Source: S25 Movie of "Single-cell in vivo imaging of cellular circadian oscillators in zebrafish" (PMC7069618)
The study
The authors made a transgenic zebrafish, Tg(nr1d1:VNP), in which the promoter of the clock gene nr1d1 drives a destabilised, nuclear Venus fluorescent protein. They follow single cells in living larvae and test how light conditions affect the reporter.

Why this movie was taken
It is fish 3 of the LD_LD group, kept in 12 h/12 h light–dark cycles throughout, the control for larvae moved to constant darkness at 5.5 dpf. Green is the reporter in the pineal gland, seen from the dorsal side by two-photon microscopy (900 nm, 25x). The four panels are the same fish, left to right 6.0, 6.5, 7.0 and 7.5 days postfertilization (.0 is dawn, lights on; .5 is dusk). The larva was anaesthetised and mounted for each session and swam freely in between. The 57 frames appear to step through depth in the stacks, not through time; the direction is not stated. Slanted black borders probably come from 3D alignment of the stacks. No scale is given.

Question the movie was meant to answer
Does reporter brightness in pineal cells differ between the four time points under light–dark cycles, and how?

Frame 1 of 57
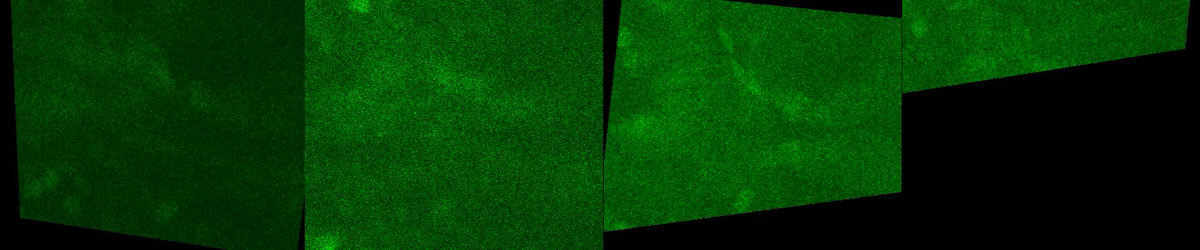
The zebrafish pineal is a small, light-sensitive clock organ under the skull roof, where photoreceptor cells sense light directly, run their own circadian oscillators and time nightly melatonin release. In each cell, Clock/Bmal proteins are known to activate nr1d1 through E-boxes, and the Nr1d1 protein represses bmal genes, adding a stabilising loop to the core Per/Cry feedback. In this larva the nr1d1 promoter drives nuclear Venus that is degraded quickly, so a nucleus's brightness should follow recent promoter activity, with a lag for Venus to mature and decay. Two dawns and two dusks under continued light–dark cycles test whether that output differs with time of day, and give the control for larvae placed in darkness.

At this depth, probably an end of the stack, few cells report convincingly. Faint rounded patches, perhaps reporter-positive nuclei, sit at the margins at 6.0, 6.5 and 7.0 dpf. A thin curved streak, clearest at 7.0 and with fainter counterparts at 6.0 and 6.5, is too elongated for a typical nucleus and may be other tissue or autofluorescence. The diffuse haze is weakest at 6.0 and fills both dusk and dawn panels later, so it says little about promoter activity. Only a sliver of tissue is sampled at 7.5, so no dawn–dusk rhythm can be read yet.

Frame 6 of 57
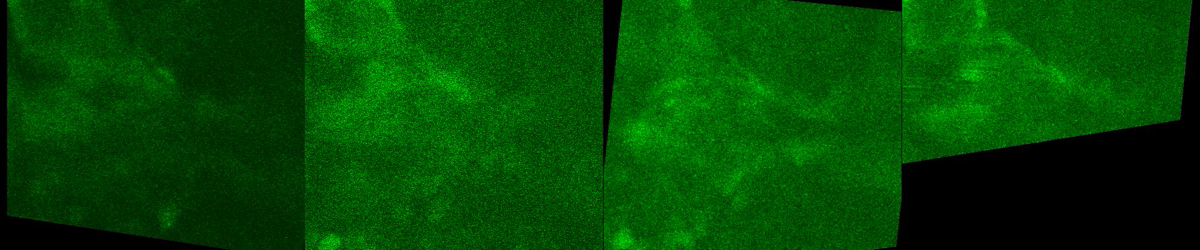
The sections are still passing through tissue with few clear pineal nuclei, so they show the gland's surroundings more than its clock output. A thin oblique band now runs through all four sessions at about the same place, bordering a hazier, brighter region. Because it persists from dawn to dusk and continues through several planes, it is probably a fixed structure such as a tissue boundary, a vessel wall or a flattened covering cell, which supports its being something other than a nucleus.

A few compact patches remain near the margins at 6.0, 6.5 and 7.0 dpf. They could be cells with an active nr1d1 promoter, though whether they belong to the pineal is unclear. Others at 6.0 fade as the plane leaves them, which is not promoter shutdown. The 6.0 haze is still weakest, yet dawn at 7.0 resembles dusk at 6.5, so no daily rhythm can be read.

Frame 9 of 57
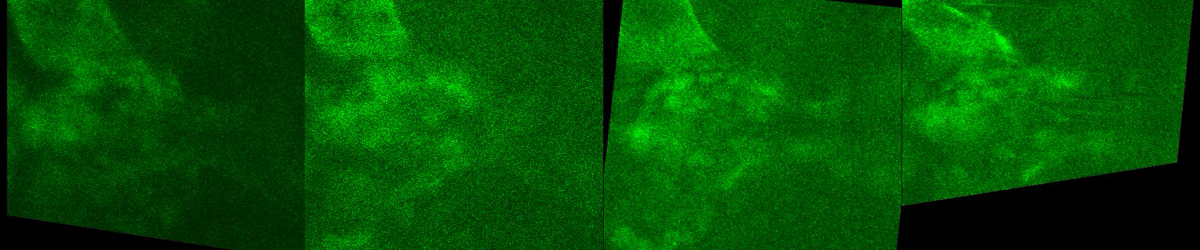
The tissue's fixed architecture is becoming clearer, but the clock cells still are not resolved. As the plane advances, a smooth-edged lobe sharpens in all four sessions, with a patchy, probably cellular region beside it, partly separated by a darker gap. The oblique band now reads as the lobe's edge continuing into these patches, which favours a tissue boundary over a single vessel. The lobe's diffuse, nearly even signal does not look nuclear, so it may be autofluorescence or scattered light rather than nr1d1 promoter activity.

The patchy region could be the edge of the pineal or out-of-focus reporter nuclei. A short slanted streak seen at 7.0 enters the 7.5 section at the matching place, so it is a lasting structure, not a cell that switched on at dusk. Patches look weaker at 6.0, but so does the surrounding background, so depth or detection could explain it and no rhythm can be read.

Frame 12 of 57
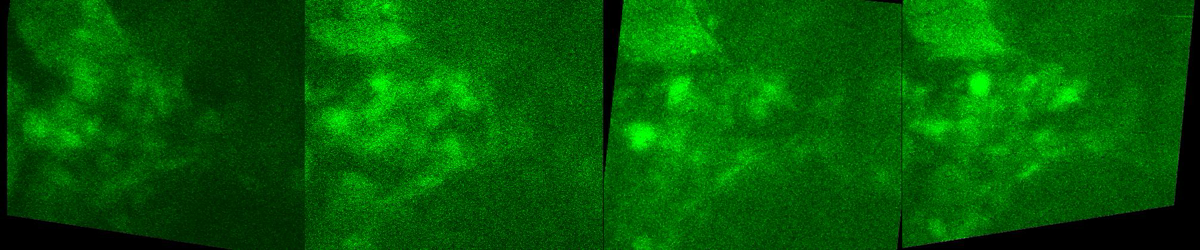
Individual reporter-expressing cells now emerge, and their nr1d1 promoter output looks uneven from cell to cell. The patchy region resolves into compact, rounded bodies, the size and shape expected of Venus-filled nuclei, so I now favour cells over haze there, probably at the pineal's edge. As the plane enters them they brighten over successive sections, which is depth and not promoter induction.

One nucleus just beside the smooth lobe is intense at 7.0 and 7.5, with weaker, blurrier signal at the matching place at 6.0 and 6.5; it may be the same cell. Another is strong at 7.0 but less distinct at 7.5. Such differences could reflect cell type, maturity or clock phase, or merely unequal focus; in other pineal imaging, reporter onset is known to vary between cells. Bright nuclei at both dawn and dusk mean no shared rhythm can be read yet.

The slanted streak, now visible faintly at 6.0 too, remains a fixed structure.

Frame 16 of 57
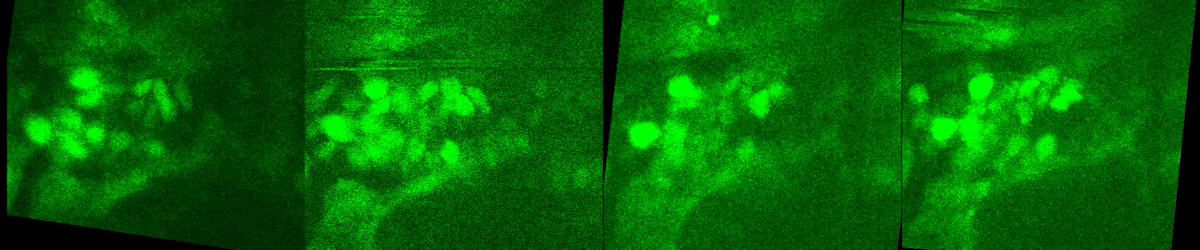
The pineal's clock cells now resolve as a population with graded nr1d1 promoter output: a few large, round nuclei full of Venus, dimmer neighbours between them, and a cluster of slender, slanted nuclei to one side. The arched layout of the slender nuclei suggests packed, elongated cells, perhaps photoreceptors arranged around a lumen, though cell type is unmarked here.

Two intense nuclei occupy matching places in all four sessions, so probably the same cells keep strong reporter through both dawns and dusks. This corrects my last note: their apparent weakness at 6.0 and 6.5, and in one case at 7.5, was mostly depth. They now look near saturation, which could hide a rhythm.

The dimmer cells are more informative. More of them stand out at both dusks than at 7.0, hinting at higher output after the light phase, but unequal background and focus leave this tentative.

The slanted streak broadens into the border of a diffuse, non-nuclear region, supporting a fixed tissue boundary.

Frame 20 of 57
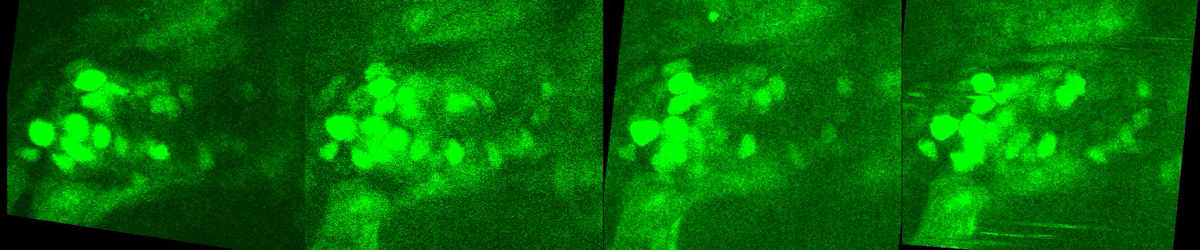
The pineal's cells now separate into two groups: a core with very strong nr1d1 promoter output and a fringe with weak output. At 6.0 several core nuclei gain crisp edges and reach full intensity over these sections while keeping their places, so the plane is reaching their midlevels; the promoter is not switching on. Matching core nuclei are intense at both dawns and both dusks. That extends the strong class beyond the two cells I noted, but at this display level saturation hides any daily change.

Small, dim nuclei also appear on the far side of the gland in a loose arc, perhaps marginal pineal cells or cells covering it. They are distinct at 6.5 and 7.5, fainter at 7.0 and barely visible at 6.0. The 7.0–7.5 contrast is the more useful, because background is similar there; it modestly supports higher output at dusk, though slightly different planes could mimic this.

The slender nuclei blur at 6.0 and 6.5 as the plane leaves them.

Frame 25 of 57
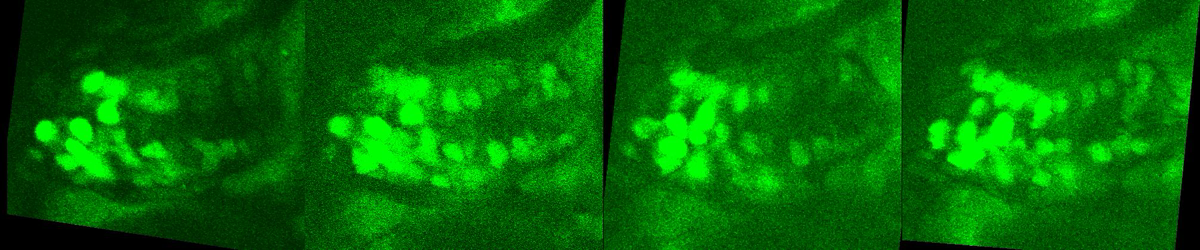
The reporter-positive cells now form two rows running back from the intense core along opposite sides of a darker middle, most clearly at 6.5 and 7.5. This layout suggests a hollow gland with nuclei in its wall and a lumen, or cell parts without nuclei, between them. Because the far nuclei join these rows, I now favour pineal cells over the covering cells I suggested in the last note.

Within the rows, more nuclei stand out at both dusks; at 7.0 a few near the core are clear and the farther ones fade, and at 6.0 most are faint. The repeat over two days strengthens the case for higher nr1d1 promoter output after the light phase in these unsaturated cells, though 6.0 also has lower background. The core remains too bright to compare.

The rapid rearrangement of core nuclei at 7.5 does not reflect changing expression: brief tissue movement tore those sections, so depth matching there is uncertain.

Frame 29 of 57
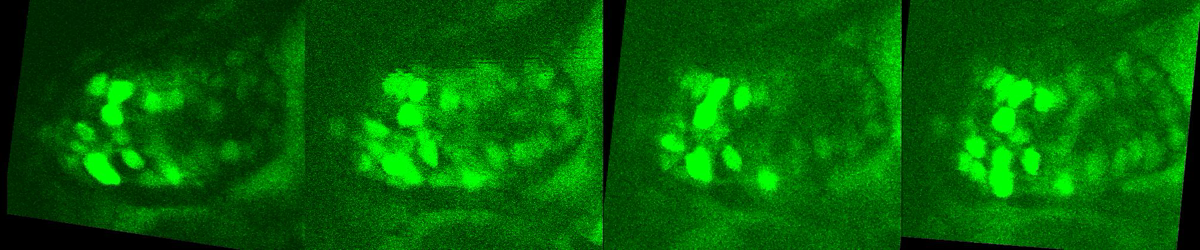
The gland now reads as a closed vesicle. The two rows of weakly expressing cells meet at the end opposite the core, ringing a dim interior just inside a dark contour. This strengthens the case for a wall around a lumen, although a central zone of cell processes would look similar.

As the plane leaves overlapping neighbours, the core separates into individual nuclei. A recognisable set recurs in all four sessions: a chain on one side, a large nucleus opposite with an oval one beside it, and another farther along the wall. The same cells therefore probably hold strong nr1d1 promoter output at both dawns and dusks, and depth matching at 7.5 is now more trustworthy than in my last note.

In the ring, nuclei form a nearly continuous chain at 7.5 and a blurrier one at 6.5, but are sparse and faint at 7.0 and 6.0. That again favours higher output at dusk in the weak cells. Brief motion disturbs one side at 6.5, and the oval nucleus, bright at 7.0 too, shows no clear dusk excess.

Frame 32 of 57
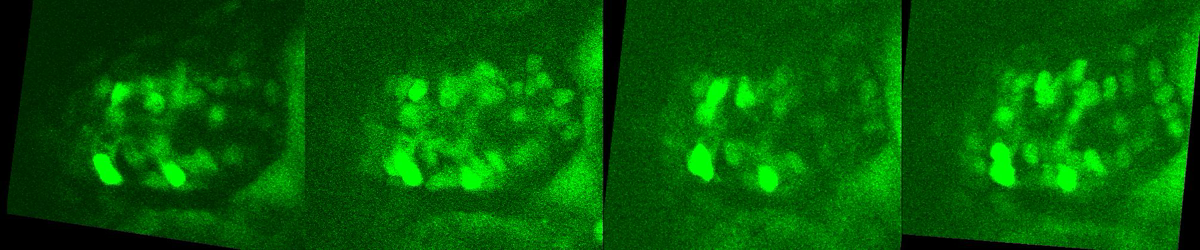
The pineal's weak cells now stand out as the strong core thins, revealing how widely nr1d1 promoter output is shared through the gland wall. The core chain and the oval nucleus fade in place, at slightly different depths in each session, because the plane is leaving them rather than because Venus is decaying. The large nucleus and the one farther along the same wall stay intense at both dawns and both dusks, so they lie deeper or are bright enough to spread through more sections.

At 7.5 a slanted band, probably overlapping nuclei or an elongated cell, links the two walls and bounds the dim interior on its core side. This makes the interior smaller than my last note implied, whether it is lumen or cell processes.

Far-wall nuclei are distinct at 6.5 and 7.5 but sparse and faint at 7.0, again favouring higher output at dusk. At 6.0 several weak nuclei are now clear against the low background, so output there is reduced, not absent.

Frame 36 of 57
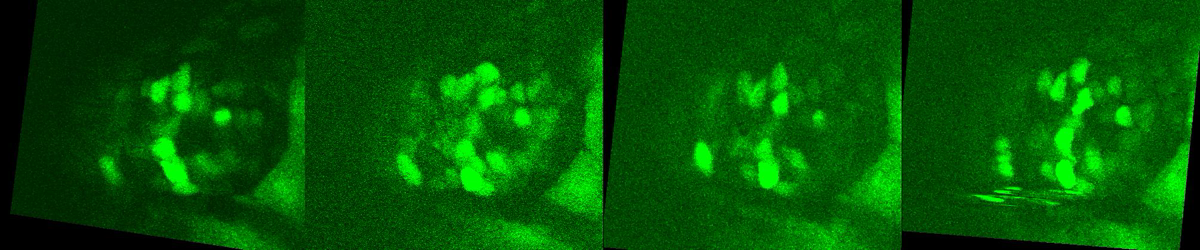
The gland's middle now proves to contain reporter-positive cells of its own. The slanted band I described at 7.5 resolves into a chain of nuclei between the two walls, supporting overlapping nuclei over one elongated cell. A matching round nucleus sharpens at 6.0 beside the intense cell on the near wall, with a similar one at 6.5 and a weaker one at 7.0. These cells brighten in place as the plane reaches them, while the large core nucleus shrinks and fades and the far-wall ring blurs, so neither change reports promoter switching.

The large nucleus remains brightest at 7.0, suggesting that this session lags slightly in depth, which could explain its weaker bridge. A lone nucleus across the dim interior is strong at 6.5 and 7.5 and small and dim at 7.0, fitting higher nr1d1 promoter output at dusk, but it is also strong at 6.0. The dusk excess is therefore not uniform across cells or dawns, unless depth mismatch explains the difference.

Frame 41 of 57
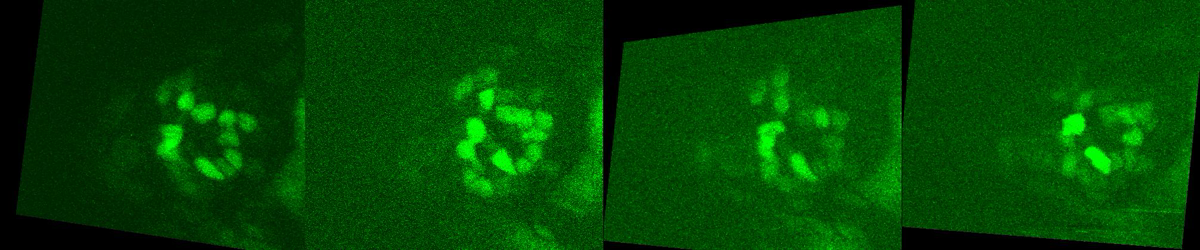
The gland tightens here into a compact rosette of clock cells around a dark centre in all four sessions. Last note's bridge now reads as one side of this ring rather than a partition. In the salmon pineal, most photoreceptors lie along a lumen and push their outer segments into it (PMC13243063), and a similar layout would fit here, though cell type and lumen are unmarked. The large core nucleus shrinks and disappears as the plane leaves it.

A slanted, elongated nucleus sharpens in the ring in every session, probably the same cell. It reaches the display ceiling at both dusks, 6.5 and 7.5, but stays below it at both dawns, 6.0 and 7.0. This fits higher nr1d1 promoter output at dusk, although it is still brightening at 7.0 as the plane enters it, so its level there cannot be judged yet.

The lone nucleus fades at 7.5 while strengthening at 7.0, supporting a depth lag at 7.0. Even its best 7.0 section stays dimmer than its 7.5 peak, which is itself capped by saturation, so depth alone probably does not explain that difference. Its strong 6.0 signal still argues against a rhythm that is uniform across cells.

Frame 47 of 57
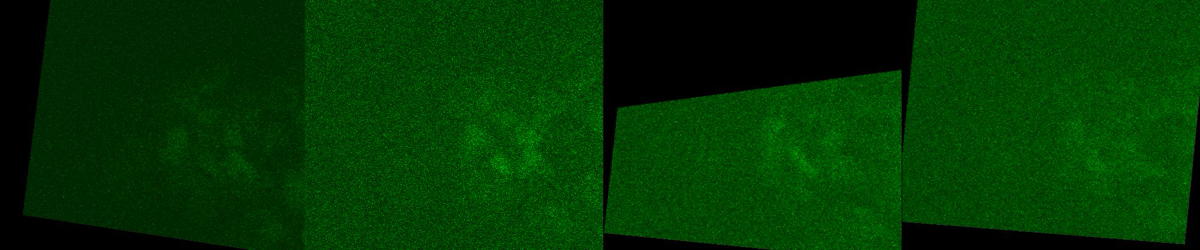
The pineal's reporter-positive cell layer is ending here. The rosette fades in all four sessions over a few sections, leaving only faint nuclear remnants, clearest at 6.5. Because dawn and dusk sessions fade together while the nuclei keep their places, the plane is leaving the cells; Venus is not decaying. Outlying nuclei vanish before the inner ring at 7.0, as expected where a rounded gland narrows. The dark centre never fills with nuclei, so a lumen or nucleus-free processes probably continue to this face of the gland.

The slanted nucleus at 7.0 brightens over the first sections and then outlasts its 7.5 counterpart, so part of its earlier weakness was the depth lag. Its best 7.0 section still falls just short of the ceiling it reaches at 6.5 and 7.5. Above background it only matches its best section at 6.0, about a tenth below both capped dusk values. Both dawns therefore fall below both dusks in this cell, as expected for higher nr1d1 promoter output after the light phase, but saturation hides how large the difference is. The last remnants are too faint to show a rhythm.

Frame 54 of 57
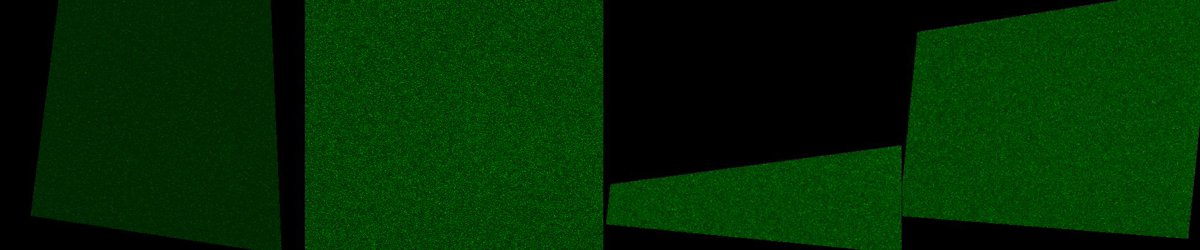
The plane has now left the pineal's reporter-positive cells in every session. The last rosette nuclei fade in place over a few sections and none can be recognised in any panel by the end. At 7.0 they are lost before the cropped edge passes their site. At 6.0 a few faint rounded patches beside the ring outlast it slightly, perhaps outlying cells, though whether they belong to the gland is unclear. Dawn and dusk sessions empty together, so this is the gland's edge in depth, not Venus decay.

These cell-free planes are a useful control: 6.0 stays at little more than half the level of the other three with no nuclei in view, so its low background reflects detection or display settings rather than less Venus. With that background subtracted, non-nuclear tissue around the gland is on the whole about as bright at 6.0 as at 7.0, so the two dawns can be compared with the dusks after all. Unsaturated nuclei matched across sessions, each at its own best depth, are then typically about 1.3 times brighter at 6.5 than at 6.0. Reduced nr1d1 promoter output at 6.0 therefore remains the better reading for many cells, though not for the lone nucleus.

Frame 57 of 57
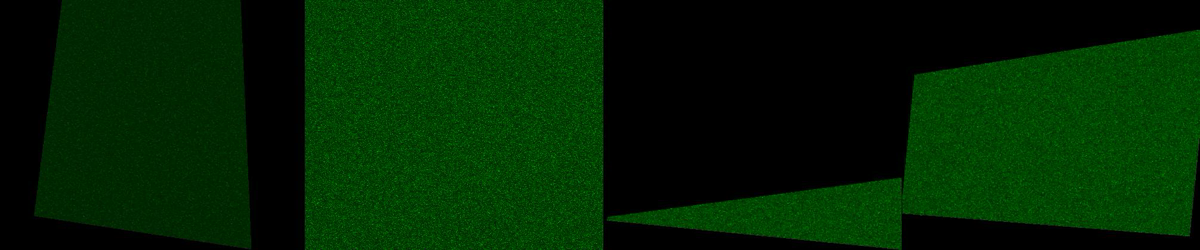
No reporter-positive cell is visible in any session over these last planes, so the system shows no new change in nr1d1 promoter output. The remaining signal is even and grainy with no tissue structure, so the stack probably ends outside the larva's dorsal surface, and 6.0 stays darkest. Much of the haze I first described was probably the same background.

Across the stack, the gland's strongest cells keep intense Venus at both dawns and both dusks, with saturation hiding the size of any rhythm. Among unsaturated nuclei matched between sessions at their own best depth, about nine in ten are brighter at 6.5 than at either dawn and at 7.5 than at 7.0, typically by 1.3 to 1.5 times, while the two dusks are equal. Because depth is matched, the lag at 7.0 does not explain this, and a steady developmental rise would not make 7.0 dimmer than 6.5. Non-nuclear tissue is also somewhat brighter at dusk, so detection accounts for part of it, particularly between 7.0 and 7.5. Reporter is therefore probably higher at dusk in most measurable pineal cells, as expected if Clock/Bmal drive builds it through the day.

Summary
The larval pineal is a clock organ whose photoreceptors sense light directly. Clock/Bmal is known to drive nr1d1, so each Venus-filled nucleus reports recent promoter activity, slightly delayed. The frames step through depth in one fish at 6.0 and 7.0 dpf (dawns) and 6.5 and 7.5 dpf (dusks), so cells appearing and fading within a panel mark the plane's passage, not switching.

In every session, the plane crosses mostly non-nuclear tissue, reaches the first clear nuclei around frame 12, then a core of very bright cells. Around frame 29, weaker cells form a wall running from this core around a dim interior. By frame 41 a compact rosette surrounds a dark centre, and by frame 54 the cells are gone. Recognisable nuclei recur in matching places, so the gland's layout and its strong cells persist over the 1.5 days sampled, while most unsaturated cells are brighter at dusk than at dawn.

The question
Yes, for most cells that can be measured: reporter is higher at dusk. With each session's cell-free background subtracted and nuclei matched at their own best depth, 41 of 45 unsaturated nuclei are brighter at 6.5 than at 6.0, 48 of 50 than at 7.0, and 51 of 57 are brighter at 7.5 than at 7.0. Typical ratios are 1.3 to 1.5, and the two dusks are equal, so neither the depth lag at 7.0 nor a steady developmental rise explains the pattern. Matching was automatic and some pairs may be wrong. Non-nuclear tissue also rises at dusk, typically 1.1 to 1.2 times, so part of the excess may be detection; the 6.5–7.0 step is the firmest and the 7.0–7.5 step the less secure. The brightest cells are saturated, so their rhythm cannot be sized, and some cells differ: a lone nucleus is as strong at 6.0 as at dusk. Two sibling light–dark larvae lean the same way, though one shows almost no fall from 6.5 to 7.0 and their tissue also varies. In one larva moved to darkness at 5.5 dpf, nuclei rise from 6.0 to 6.5 but not from 7.0 to 7.5, which suggests that the daily rise weakens without light.

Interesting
1. Bright core and weak wall cells occupy separate regions in every session (frame 29). They could differ in type, maturity or baseline promoter drive. I am confident of the pattern, not its cause. Imaging this reporter with photoreceptor and projection-neuron markers, at lower gain and from earlier ages, would test this.

2. Nuclei ring a dark centre that stays empty through successive planes (frames 41–47). It may be a lumen receiving photoreceptor outer segments, as in salmon (PMC13243063), or a zone of nucleus-free processes. In another larva of this study, aanat2-labelled cell material fills much of the gland's interior between the nuclei, which favours processes or outer segments over a wholly empty cavity. The arrangement is clear; its identity is a guess. Membrane, apical-junction and outer-segment labels would distinguish them.

3. Dawn–dusk contrast may vary among cells: a lone nucleus is strong at 6.0, 6.5 and 7.5 but dimmer at 7.0 even at its best depth (frames 36–41). This could reflect different phases or amplitudes, or session differences in detection and saturation. I am unsure. Tracking individual nuclei every few hours for several days, normalised to a constitutive nuclear marker, would test it.

